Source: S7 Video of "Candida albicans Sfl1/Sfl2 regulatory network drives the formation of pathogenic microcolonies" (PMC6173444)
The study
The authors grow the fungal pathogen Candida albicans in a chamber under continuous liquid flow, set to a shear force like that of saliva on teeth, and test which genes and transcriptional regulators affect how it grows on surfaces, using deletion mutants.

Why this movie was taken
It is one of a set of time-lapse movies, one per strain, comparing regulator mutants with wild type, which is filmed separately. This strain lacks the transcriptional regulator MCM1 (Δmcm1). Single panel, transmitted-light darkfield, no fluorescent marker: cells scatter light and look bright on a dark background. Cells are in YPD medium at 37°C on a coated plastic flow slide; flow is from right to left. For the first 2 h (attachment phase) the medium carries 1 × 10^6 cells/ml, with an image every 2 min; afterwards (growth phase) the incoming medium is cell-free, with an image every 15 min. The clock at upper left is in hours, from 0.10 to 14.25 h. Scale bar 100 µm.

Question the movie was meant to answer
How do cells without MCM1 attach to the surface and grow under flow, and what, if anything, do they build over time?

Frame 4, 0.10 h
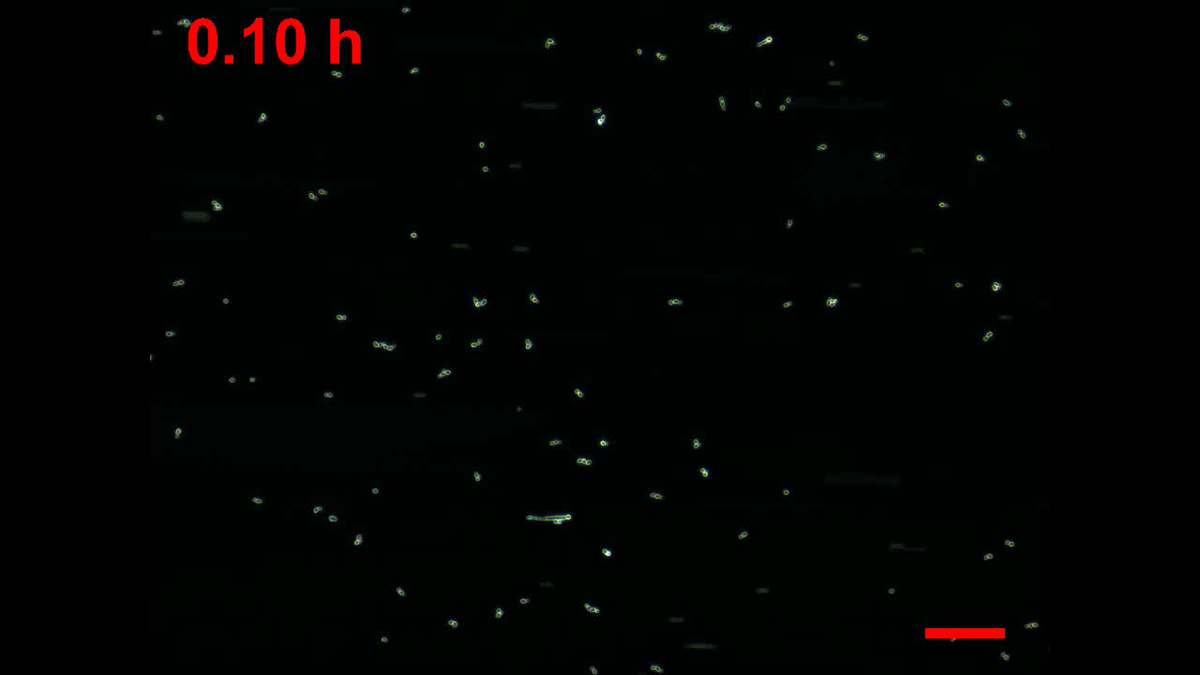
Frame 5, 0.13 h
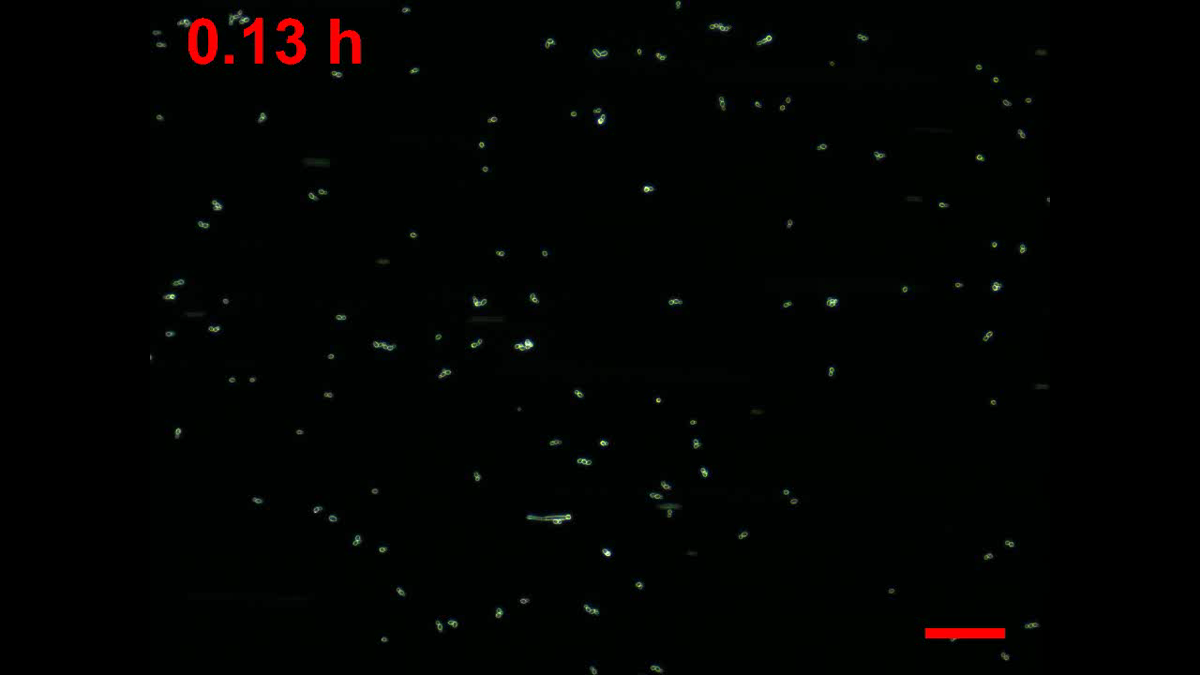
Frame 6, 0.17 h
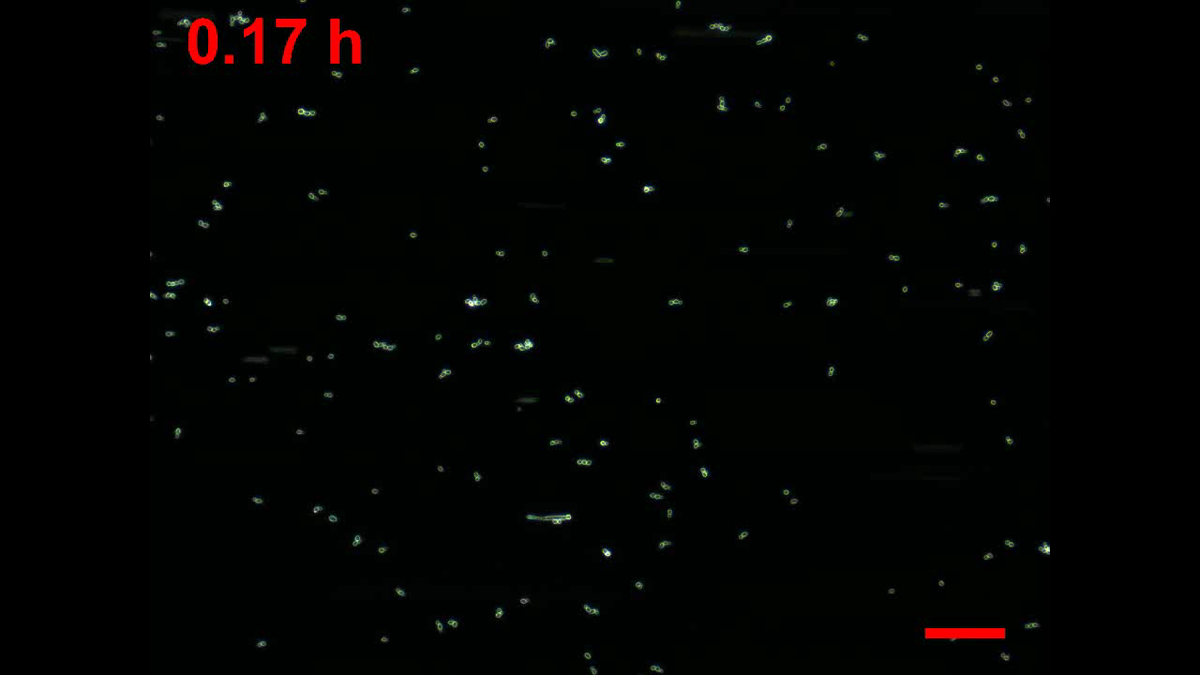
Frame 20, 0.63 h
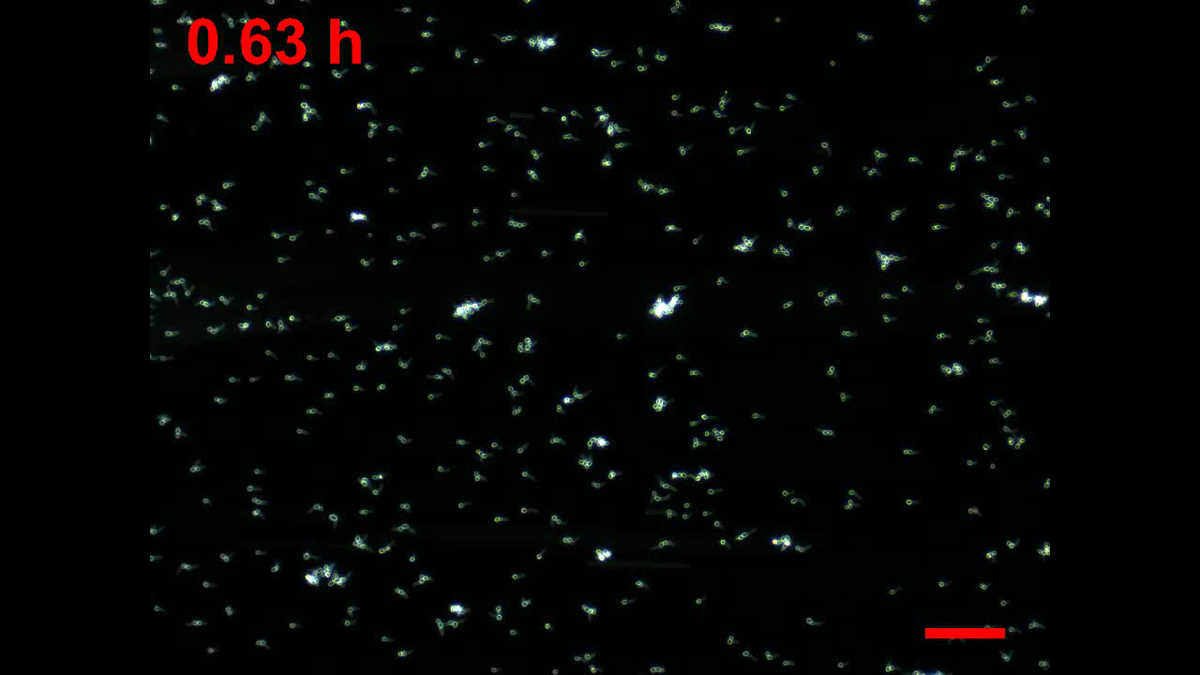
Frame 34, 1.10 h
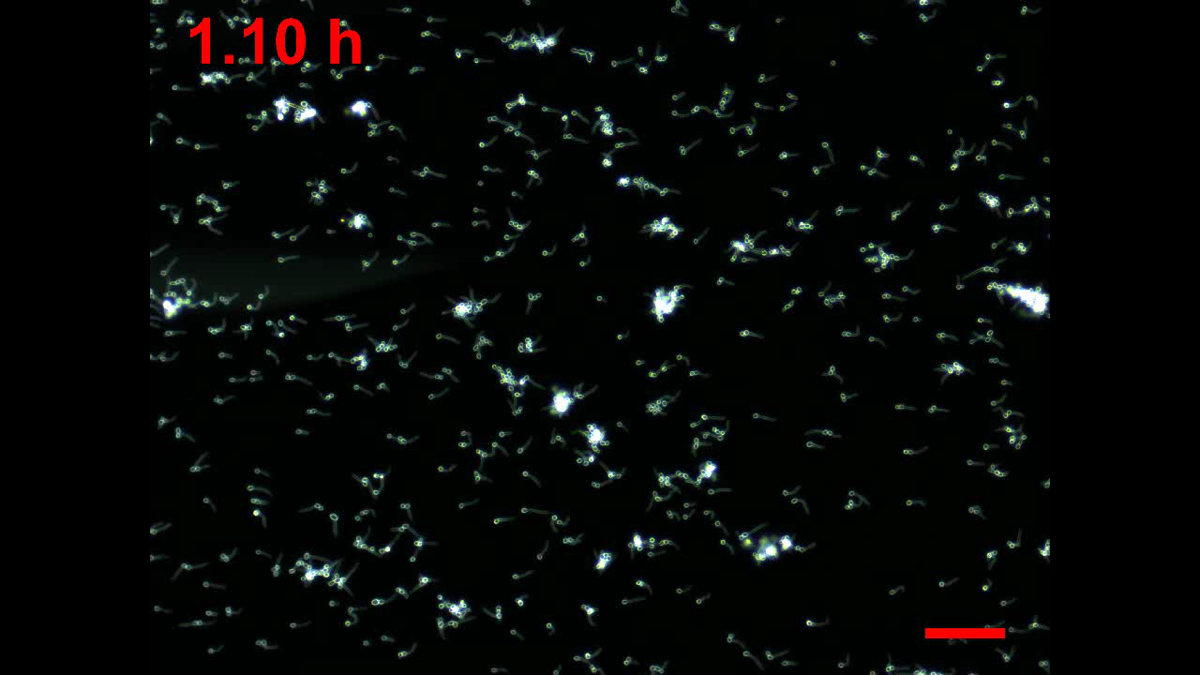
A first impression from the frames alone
Germ tubes emerge with a strong bias toward upstream. Seen: while mother cells stay put, most new tubes point into the flow (notes: about five in six within 60° at 0.63 h, about four in five at 1.10 h; one in three expected by chance). Established: passive drag should bend a free tube downstream, and Candida hyphae can orient to contact and other cues. Inference: the polarity site may sense flow, a solute gradient around the cell, or the adhesion geometry. Alternatively, shear may select or pivot cells so that surviving tubes point upstream. The separately filmed wild type reportedly shows the same bias, so it is probably independent of Mcm1. The background does not mention it.

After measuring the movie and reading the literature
Candida cells sprout their first filament upstream
When single Candida albicans cells stuck under flowing liquid send out their first filament, about nine in ten send it into the oncoming flow, but whether the cell chooses that side or lands already facing it is not settled.

The test that would decide the cause, stopping or reversing flow, is not available, and images are 2 min apart. What follows separates the pattern, which is clear, from its origin, which is not.

Candida albicans cells that land under flow soon germinate. In this Δmcm1 movie, 126 of 134 freshly landed cells without a resolvable tube sent their first tube within 60° of upstream; 5 pointed downstream. Chance would give a third. Frame by frame the share is 93-97% at frames 20-34, or 83% over all tracked objects with a tube. The first reader's observation is confirmed.

It is not special to this mutant: wild type 42 of 45, Δtye7 137 of 153. In Δefg1, which makes no germ tubes in the view examined, protrusions show no consistent side. Its faint asymmetry is neutral at frame 16 and slightly upstream at frame 34, much weaker than in germinating strains.

Selective loss is not the answer: 5 of 1,528 tracked objects vanished. Nor is later swinging: once visible, tubes turn by a median of 3.4-3.7°.

The hard question is whether the site is chosen after landing or the cell lands already facing that way. For a choice: bias grows from R=0.43 at first appearance to 0.76 within 16 min; cells with faint asymmetry on the downstream half still sprouted upstream in 46 of 55 cases; near-symmetric cells did so in 25 of 27 (Δmcm1) and 10 of 12 (Δtye7). About nine Δmcm1 mother-bud pairs lying steadily across the flow all sprouted upstream, by eye; the automatic count of 13 of 13 includes round and border-cut cells. For oriented landing: 18 of those 27 near-symmetric cells already leaned upstream; several steady pairs arrive with a faint upstream haze; cells arriving with visible tubes point upstream in 72-92%. Against both reading and method: elongated bodies changed axis by at least 15° in 18 of 47 Δmcm1 cells, 36-53% of mothers shifted over 1 µm, and six wild-type doublets gave four downstream.

I put choice after landing at about 50% and oriented landing at about 40%; both probably act. Sensing is inference.

The paper says later tip growth, at 20 h, is unrelated to flow; Figs 1 and 5 and S3 Fig show no germ-tube angles. In the videos tip growth remains upstream-biased to 2 h. The nearest paper opened, PMC5715965, describes rolling of germinated cells but not tube direction after attachment in the passages read. Older rheotropism work was not retrievable, so novelty is provisional.

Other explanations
1. Oriented landing: a cell with a small, perhaps unresolved, stub sticks by it and its body trails downstream (about 40% as main cause). For: landing asymmetry is already upstream; cells landing with a visible tube point upstream in 0.82 (n=33), 0.72 (n=58), 0.92 (n=39); rolling before sticking is reported. Against: bias rises after landing, from R 0.43 to 0.76 in 16 min; cells with faint downstream asymmetry still sprout upstream in 46 of 55, though faint asymmetry may be noise.
2. Random emergence, then passive turning of the attached cell (about 8%). Against: median rotation 3.4-3.7° once a tube is visible; transverse pairs sprout upstream. For: axis changes ≥15° in 24-38% of elongated bodies by strain; 36-53% of mothers shift >1 px. Yaw before the tube is visible is untested.
3. Loss of cells with downstream tubes (about 1%). Against: 5 of 1,528 tracked objects vanished. Objects lasting under 3 frames are not counted.
4. Optical, codec, border or measurement bias as main cause (about 1%). Δefg1 protrusions show no consistent side (R 0.07-0.20). Its faint asymmetry is neutral at frame 16 (40/117 upstream, 55 downstream) but slightly upstream at frame 34 (38/76 versus 23; p=0.002), far weaker than in germinating strains. Border-cut cells are few.
5. Specific to Δmcm1: not supported, since WT and Δtye7 show it.

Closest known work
PMC5715965 (passages read) is nearest: same laboratory, chamber and darkfield imaging. It reports that cells roll before sticking and that germinated cells often roll about their short axis with the long axis perpendicular to flow, and says the role of rolling styles could not be determined. It does not, in the passages read, give germ-tube direction after attachment. What is left as new: the upstream bias of first tubes, its size and its presence in three strains.
PMC6707306 (passages read): rolling, firm attachment, then commitment, mostly 23°C yeast; no upstream germination found.
PMC6558389 (passages read): germ tubes extended 'radially' under flow in Spider medium; does not report a bias.
PMC7595616 (abstract only): germinated cells adhere far more strongly than yeast, which favours the landing rival; no direction.
From memory, not retrieved: older work on rheotropism of germinating fungal spores. If confirmed, this would be a new case of a known kind.

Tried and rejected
Mother-bud doublet tracker: only 2 Δmcm1 doublets bare at landing, none with fixed axis; all 8 doublet tracks with a tube changed axis >20° (median 28°). The 6 WT doublets with fixed axis gave 4 downstream, 2 upstream. Too few to decide and against the preferred reading.
Elongated-body test: kept but weakened after viewing the cells, since some are round or cut by the border.
Flow direction from cell jumps or drift: none found; the paper's stated direction is used.
Δefg1 was measured frame by frame, not tracked. Checks gave no output (probably timeouts); WT and Δtye7 were rerun on 55 and 32 frames. A check failed; p values are now from a check.

